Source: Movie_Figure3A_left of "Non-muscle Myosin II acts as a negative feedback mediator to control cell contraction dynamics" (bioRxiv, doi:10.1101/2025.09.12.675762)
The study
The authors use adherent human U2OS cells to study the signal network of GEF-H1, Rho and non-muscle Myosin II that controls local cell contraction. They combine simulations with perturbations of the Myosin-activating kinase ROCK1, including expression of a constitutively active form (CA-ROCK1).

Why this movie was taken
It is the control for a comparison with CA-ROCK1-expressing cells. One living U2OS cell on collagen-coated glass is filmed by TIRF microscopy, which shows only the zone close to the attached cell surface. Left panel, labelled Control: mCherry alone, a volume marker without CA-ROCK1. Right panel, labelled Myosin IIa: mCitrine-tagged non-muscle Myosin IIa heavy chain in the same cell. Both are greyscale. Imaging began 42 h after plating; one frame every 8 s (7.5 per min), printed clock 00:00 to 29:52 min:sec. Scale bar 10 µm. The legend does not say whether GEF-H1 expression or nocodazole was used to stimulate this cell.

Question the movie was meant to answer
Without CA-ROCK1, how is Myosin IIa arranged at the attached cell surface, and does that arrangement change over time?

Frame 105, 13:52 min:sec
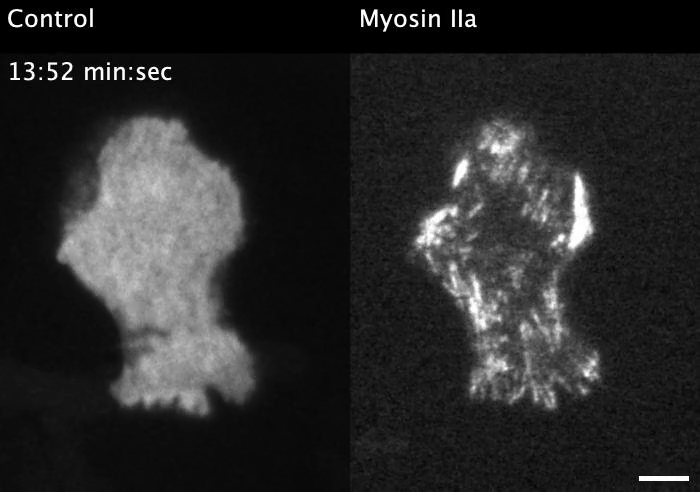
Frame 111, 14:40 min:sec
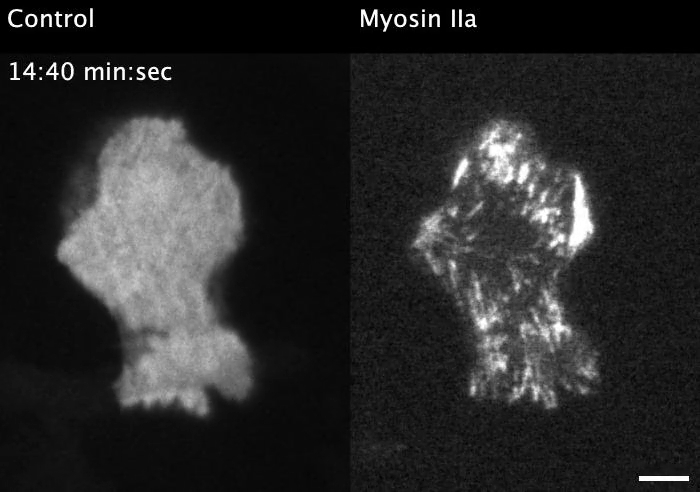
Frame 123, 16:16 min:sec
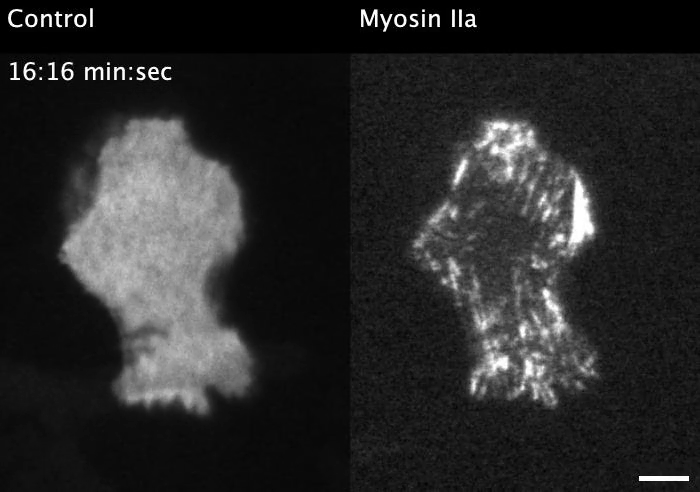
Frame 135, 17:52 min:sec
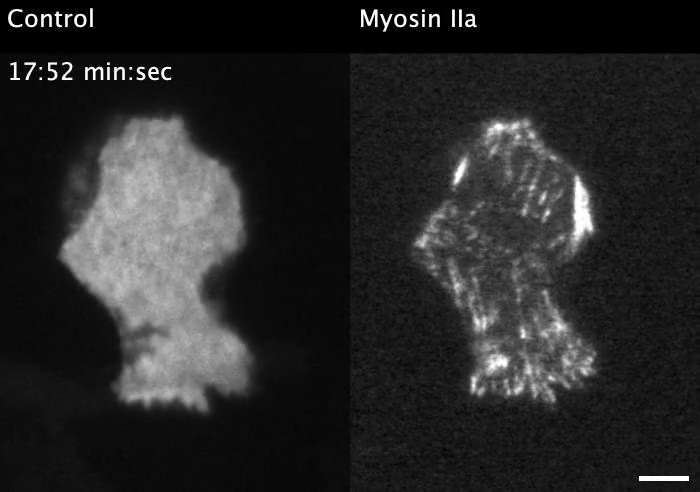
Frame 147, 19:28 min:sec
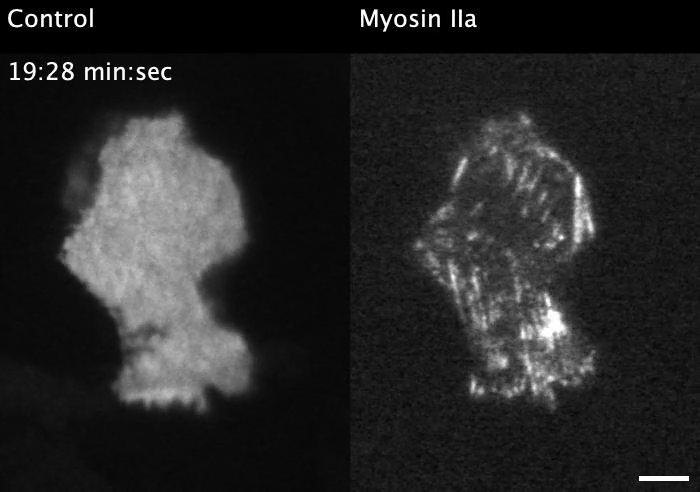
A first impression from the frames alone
A thin axial myosin strand appears in the waist and keeps its position to the end. Seen: from about frame 97 a narrow strand runs along the axis from mid-waist into the smaller lobe, at nearly the same lateral position in frames 103, 129, 154, 180, 205 and 225, while blocks on both sides come and go. Near frames 180 to 188 a bright spot lies on the smaller lobe's free margin close to its lower end. The notes do not single it out. It becomes clear in the period when the flank cable loses its link to the waist. Inference: the cell may be moving load from an edge cable to an internal fibre joining the two lobes. Timing alone does not show load transfer.

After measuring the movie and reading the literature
Internal myosin fibre lengthens by joining two pieces
In one living cell (1 of 1 unperturbed waisted cell filmed), a fine internal line of the motor protein myosin was already partly present at the start and, about 13 to 15 minutes in, gained a new upper piece that made it one line through the narrow middle of the cell; whether it took over load from the fading cable at the cell edge was not tested.

What cannot be settled comes first. The load idea needs force or cutting data, and the fibre idea needs actin and adhesion markers; the movie has neither. Everything below is one strand in one cell, with 0 of 5 other movies repeating it and none a true replicate.

The reader saw a thin axial myosin strand appear at about frame 97 and keep its place. The strand is there, but it has two histories. The 16 um in the smaller lobe are older. Myosin segments stand out along the later line from the first minutes (core/flank 1.22, then 1.34-1.39 by frame 45), though patchily, and a line is visible at frames 60-80. This part strengthens unevenly to about 1.8, while its foot changes arm and its course settles only after about frame 126.

The 11 um above it, in mid-waist, are new. On frames not used to draw the path, contrast goes from -1 with no rows above flank (frames 50-90) to 36 with all rows above flank (115-165). Of four clear late waist lines, only this one was absent before frame 90. The top piece reaches half-rise at frames 97-99; the gap to the older strand fills at 113-116, and the line is nearly continuous by frame 141. It keeps its lateral position to the end, but its upper signal drops by frame 166 and its top fades. Drift, focus and saturation do not explain this.

The edge cable's waist link halves near frame 96 and the margin retracts 5 um. The coincidence is real, but these are slow trends in one cell. With trends removed, strand and cable show no coupling of either sign beyond shifted data, a test made on the lower part only. A left-flank fibre also strengthens.

The best reading is ordinary assembly of a cortical stress fibre. Myosin beside the strand rises modestly from about frame 81 to 106 and subsides, while the new line persists for another six minutes. A 2021 U2OS study describes persistent, productive myosin pulses building thin ventral fibres that connect to existing adhesions or actomyosin. Cause remains inference, and RhoA activation alone need not create fibres.

The source paper mentions stress fibers and pulsing patches; the kymograph for this cell misses the waist. What remains new is small: the two-step history of one fibre beside a fading edge cable. Actin and paxillin imaging with traction, and edge-cable cutting, would test the handover.

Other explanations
(a) Load moves from edge cable to axial strand: about 0.10. Needs force measurement or cutting; neither exists here. For: half-times coincide (cable 96, edge 104, upper piece 97-116), and the axial line is the only 1 of 4 waist lines newly formed after frame 90. Against: the lower part predates it; both are slow trends in one cell, which coincide easily; detrended strand/cable correlation is +0.32 at zero lag and spans -0.45 to +0.43 over lags of 30 frames, which shifted data match or exceed in 14% and 24% of cases, so no coupling of either sign is shown. That test covered the lower part only.
(b) Waist narrowing aligns or crowds existing fibres: about 0.10. For: edge moves in 5 um; a left-flank fibre also strengthens (ratio 0.98 in frames 1-25 to 2.26 in 151-175; contrast 25 to 60). Against: the upper line rises in place from no contrast, without sideways sliding.
(c) An actin fibre already present, only later decorated by myosin or lowered into the TIRF zone: about 0.05 as a separate cause; not excluded without actin or depth data. mCherry shows no matching line.
(d) Separate patches that only look aligned: about 0.02 after frame 126; it fits parts of frames 1-60. Adjacent lower segments covary (r 0.51-0.58), distant ones do not (r -0.1), so the strand does not fluctuate as one unit.
(e) Focus, drift, saturation or scaling artefact: below 0.03.

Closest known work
PMC7877910 (eLife 2021; opened in passages) is nearest. Same: U2OS, TIRF, tagged NMIIA, thin ventral fibres forming with myosin pulses, linking to pre-existing adhesions or actomyosin, half-life about 25 min but variable. Differs: actin and adhesion markers, migrating cells on fibronectin, mainly under the nucleus. Left as new: only the two-step history (older lower part, new upper piece, gap filling) in a waist whose edge cable is fading, not found in the passages read.
PMC5477492 (Nat Commun 2017; opened in passages): local RhoA activation raises traction across stress fibres but makes no de novo fibres.
PMC4714978 (eLife 2015; search result only, not opened): ventral stress fibres from fusing arcs with centripetal flow, unlike the in-place rise here.
PMC7710677 (Cell Rep 2020; search result only): Rho/GEF-H1 contraction pulses of this network.
PMC4559901 and PMC4352062 (search results only): stress-fibre mechanics by laser cutting and traction; methods for a load test.

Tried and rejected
Whole strand appearing at about frame 97: rejected, lower part is earlier. Late-path selection bias: lower rise survives retracing, upper rise survives held-out frames. With the early path (frames 25-75), however, the lower ratio is flat (1.35 to 1.64 to 1.47), because the strand's course shifts. Unmasking by fading neighbours: rejected for the upper part. Chance line: lateral offsets of 5-25 px stay low. My first mid-waist myosin trace included the strand itself, so it was redone without it; the surrounding rise is smaller. Strand/cable coupling: none beyond the shift null at any lag tested. A fixed neighbouring-pulse box as trigger: peaks at frames 139-145, after the main rise. CA-ROCK1 fibres as repeats: present from the start.

